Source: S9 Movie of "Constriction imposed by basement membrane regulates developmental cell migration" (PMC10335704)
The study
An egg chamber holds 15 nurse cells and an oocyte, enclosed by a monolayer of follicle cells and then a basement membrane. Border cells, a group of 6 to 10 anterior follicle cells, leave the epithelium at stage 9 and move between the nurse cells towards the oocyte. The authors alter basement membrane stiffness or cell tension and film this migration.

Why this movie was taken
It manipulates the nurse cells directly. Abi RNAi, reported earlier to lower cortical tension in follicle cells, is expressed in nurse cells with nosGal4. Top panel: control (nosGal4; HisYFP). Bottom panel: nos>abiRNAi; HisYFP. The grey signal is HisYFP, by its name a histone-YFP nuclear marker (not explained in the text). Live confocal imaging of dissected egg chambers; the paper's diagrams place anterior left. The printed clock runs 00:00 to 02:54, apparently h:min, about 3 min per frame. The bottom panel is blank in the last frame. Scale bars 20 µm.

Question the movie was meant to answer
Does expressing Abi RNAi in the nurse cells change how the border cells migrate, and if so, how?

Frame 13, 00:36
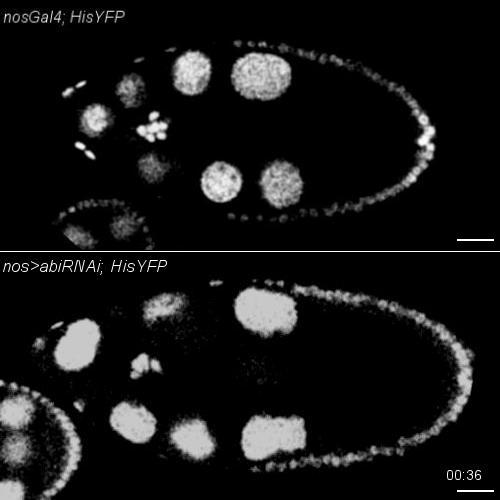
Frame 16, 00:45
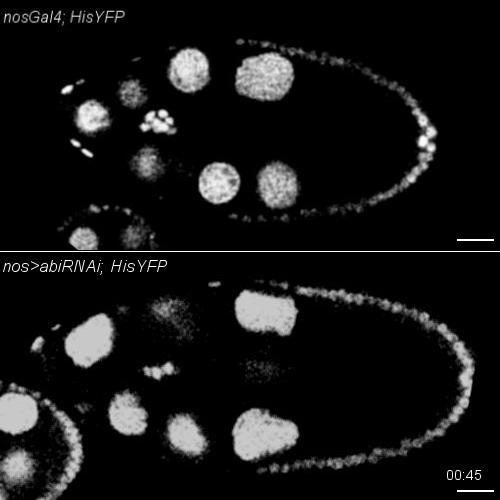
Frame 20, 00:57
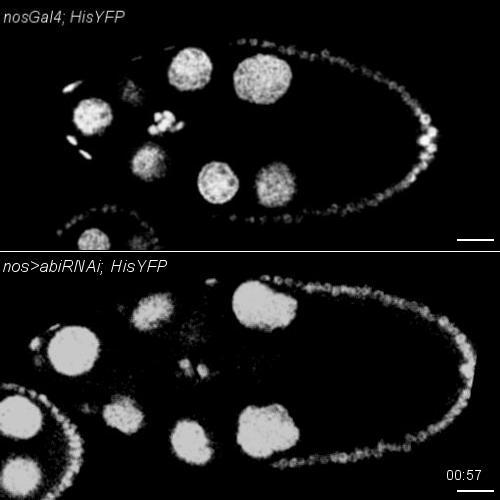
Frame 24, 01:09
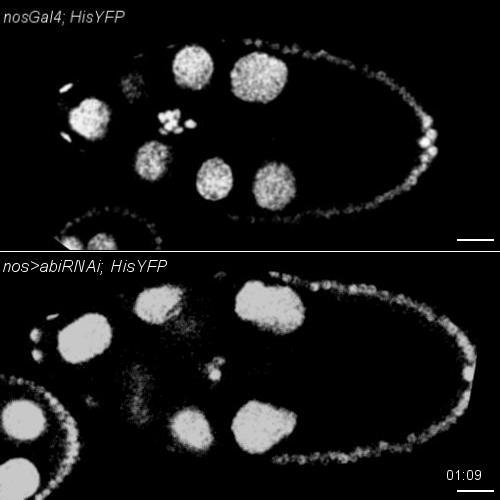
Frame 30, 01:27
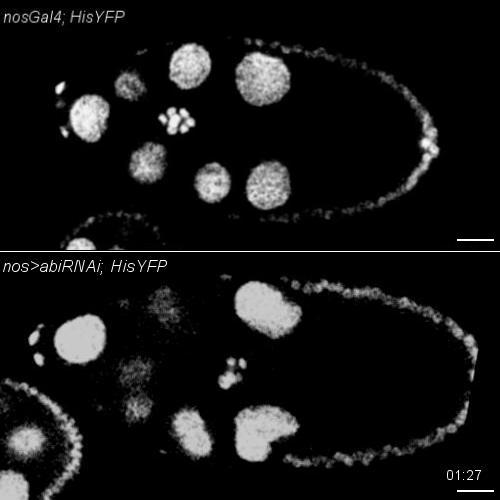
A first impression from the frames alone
Border cells advance faster between Abi-depleted nurse cells, without losing cohesion or grip. Seen: the fronts advance similarly up to about 00:36. The RNAi cluster then pulls away, covering about 80 µm by 02:12 against about 40 µm in the control, and its front is just past the last nurse nuclei. The control is still between its own last pair at 02:54. Established: nosGal4 acts in the germline, so the border cells' own WAVE complex should be intact. Inference: softer nurse cell cortices are easier to part yet still give cadherin traction. Alternatives are an older or larger RNAi chamber with wider gaps between nurse cells, or an unusually slow control. The study expected some effect; the informative part is that weaker nurse cell actin does not weaken traction.

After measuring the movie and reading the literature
Border cells move faster between Abi-depleted nurse cells
In the one pair of fly egg chambers filmed here, the border cell cluster moved about twice as far in the same time when the nurse cells carried Abi RNAi, which is the result the paper itself reports; why it moved faster, and whether its grip was unchanged, were not tested.

Not tested: nurse cell tension in this genotype, germline knockdown and border cell traction. None can be read from a nuclear marker in one plane, and I found none of them in the paper's text for nos>abiRNAi.

Border cells squeeze between nurse cells, so nurse cells that yield more easily might let them go faster. This movie compares one control chamber with one whose nurse cells express Abi RNAi.

In that 1 pair the observation holds. During the first 36 min the RNAi cluster is not faster: 15.6 µm against 18.9 µm. From 00:36 to 02:12 it gains 67.9 µm and the control 21.7 µm; totals of 83.5 and 40.6 µm match the reader. Measuring against nurse nuclei keeps the difference above twofold. Scaled to the nurse nuclear path, the clusters are level at 00:36 (0.36 and 0.33) and reach 0.97 and 0.58 by 02:12. The lead comes mainly from a sprint between about 00:24 and 01:12, while the control slows from 00:48 to 02:00. Late speeds overlap.

The nuclei appear to stay in one group in both panels, but my search disk was about 26 µm wide and one plane misses cells. That is weak support for cohesion. "Without losing grip" is inferred from progress alone.

Several measurements count against taking the twofold size at face value. The RNAi chamber has a longer nurse cell field, a cluster that starts further along and more widely spaced last nuclei. Both clips are slower than all five plotted points of their genotype. My tracking matches the plotted range for the S13 control but falls below it for S13 tj>abiRNAi, so it may read low. Frame 45 is stamped 02:12 here and 2 h 24 min in S7B'.

The paper states the speed result, with five chambers per genotype, and cites S7 Fig and this movie. The softer nurse cell explanation is the authors' own. It is plausible: Abi RNAi in central follicle cells lowered nurse cell recoil and sped migration, and in PMC8547955 germline myosin knockdown rescued delayed border cells. In 2 of 2 follicle cell Abi movies I tracked, the change is small and in the same direction, without drift correction. A reviewer questioned nurse cell shape in an earlier movie.

Verdict: a real difference in this pair, already the paper's reported result. Its cause and preserved traction are untested. The mid-route timing is a weak lead from one pair.

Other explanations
1. Mismatched pair. RNAi nurse nuclear field longer (135 against 116 µm), RNAi starts further along (0.26 against 0.14), and distance between the last nurse nuclei larger (34-44 against 28-33 µm; a nuclear distance, not the passage itself). Against: the lead survives scaling to path fraction; S7C has n = 5 each. Contributes to the gap in this pair: 0.4; explains the whole published effect: 0.15. A larger distance could also result from the RNAi.
2. Slow control. Control clip 0.36 µm/min, below all 5 plotted controls (lowest about 0.53); but the RNAi clip, 0.63, is also below all 5 RNAi points (lowest about 0.8). My tracking puts the S13 control (0.54) inside its plotted range, yet S13 tj>abiRNAi (0.59) below its lowest point, about 0.7, so my 2D method may read low. 0.4 as part of this pair's difference.
3. Abnormal germline. RNAi nuclei look lobed, but nuclear solidity barely differs: 0.90-0.97 at frame 45 for full nurse nuclei against 0.97 in control. A reviewer raised distorted nurse cells; the authors blamed focus and replaced the movie. The grey cap near 200 in the RNAi panel hampers this. 0.2.
4. Altered rotation or guidance. Rotation hampered in 20% of 5 RNAi chambers, so 1 of 5; a reviewer saw stronger rotation in this RNAi movie. I did not measure rotation. 0.15.
5. Drift, focus or clock artefact. Drift does not remove the difference. Frame 45 (02:12) looks the same as S7B' stamped 2 h 24 min, a 9% mismatch. 0.03.

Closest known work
PMC10335704 (opened): the same experiment, movie and conclusion on speed. What is left is only the uneven timing of the lead in 1 pair and the unmeasured cohesion and grip.
PMC8547955 (opened, passages): loss of fascin stiffens nurse cells and delays border cells; germline myosin light chain knockdown restores timing (migration index 0.91 against 0.65). Same idea that softer nurse cells help; differs in gene, in being a rescue rather than a gain over wild type, and in using a migration index. It cites Aranjuez 2016 (not opened).
PMC10811798 (opened, passages): prostaglandin synthases in the nurse cells affect timing and cohesion, so substrate changes can alter cohesion. Different pathway.
PMC13128136 (abstract opening only): model with propulsion along border cell-nurse cell interfaces.

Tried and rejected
Automatic trackers lost the cluster where it touches a nurse nucleus; guided tracking replaced them, with bad frames listed. Automatic following in S13 crashed; guided instead. Counts of visible cluster nuclei (window means 2.7-6.1) change with the plane and were not used for cohesion. Not run: a wider search for stray cells, sensitivity to the guide path, landmark drift correction in S13 and S14. Literature searches found no other germline Abi or SCAR border cell study, but they cover titles and abstracts only.

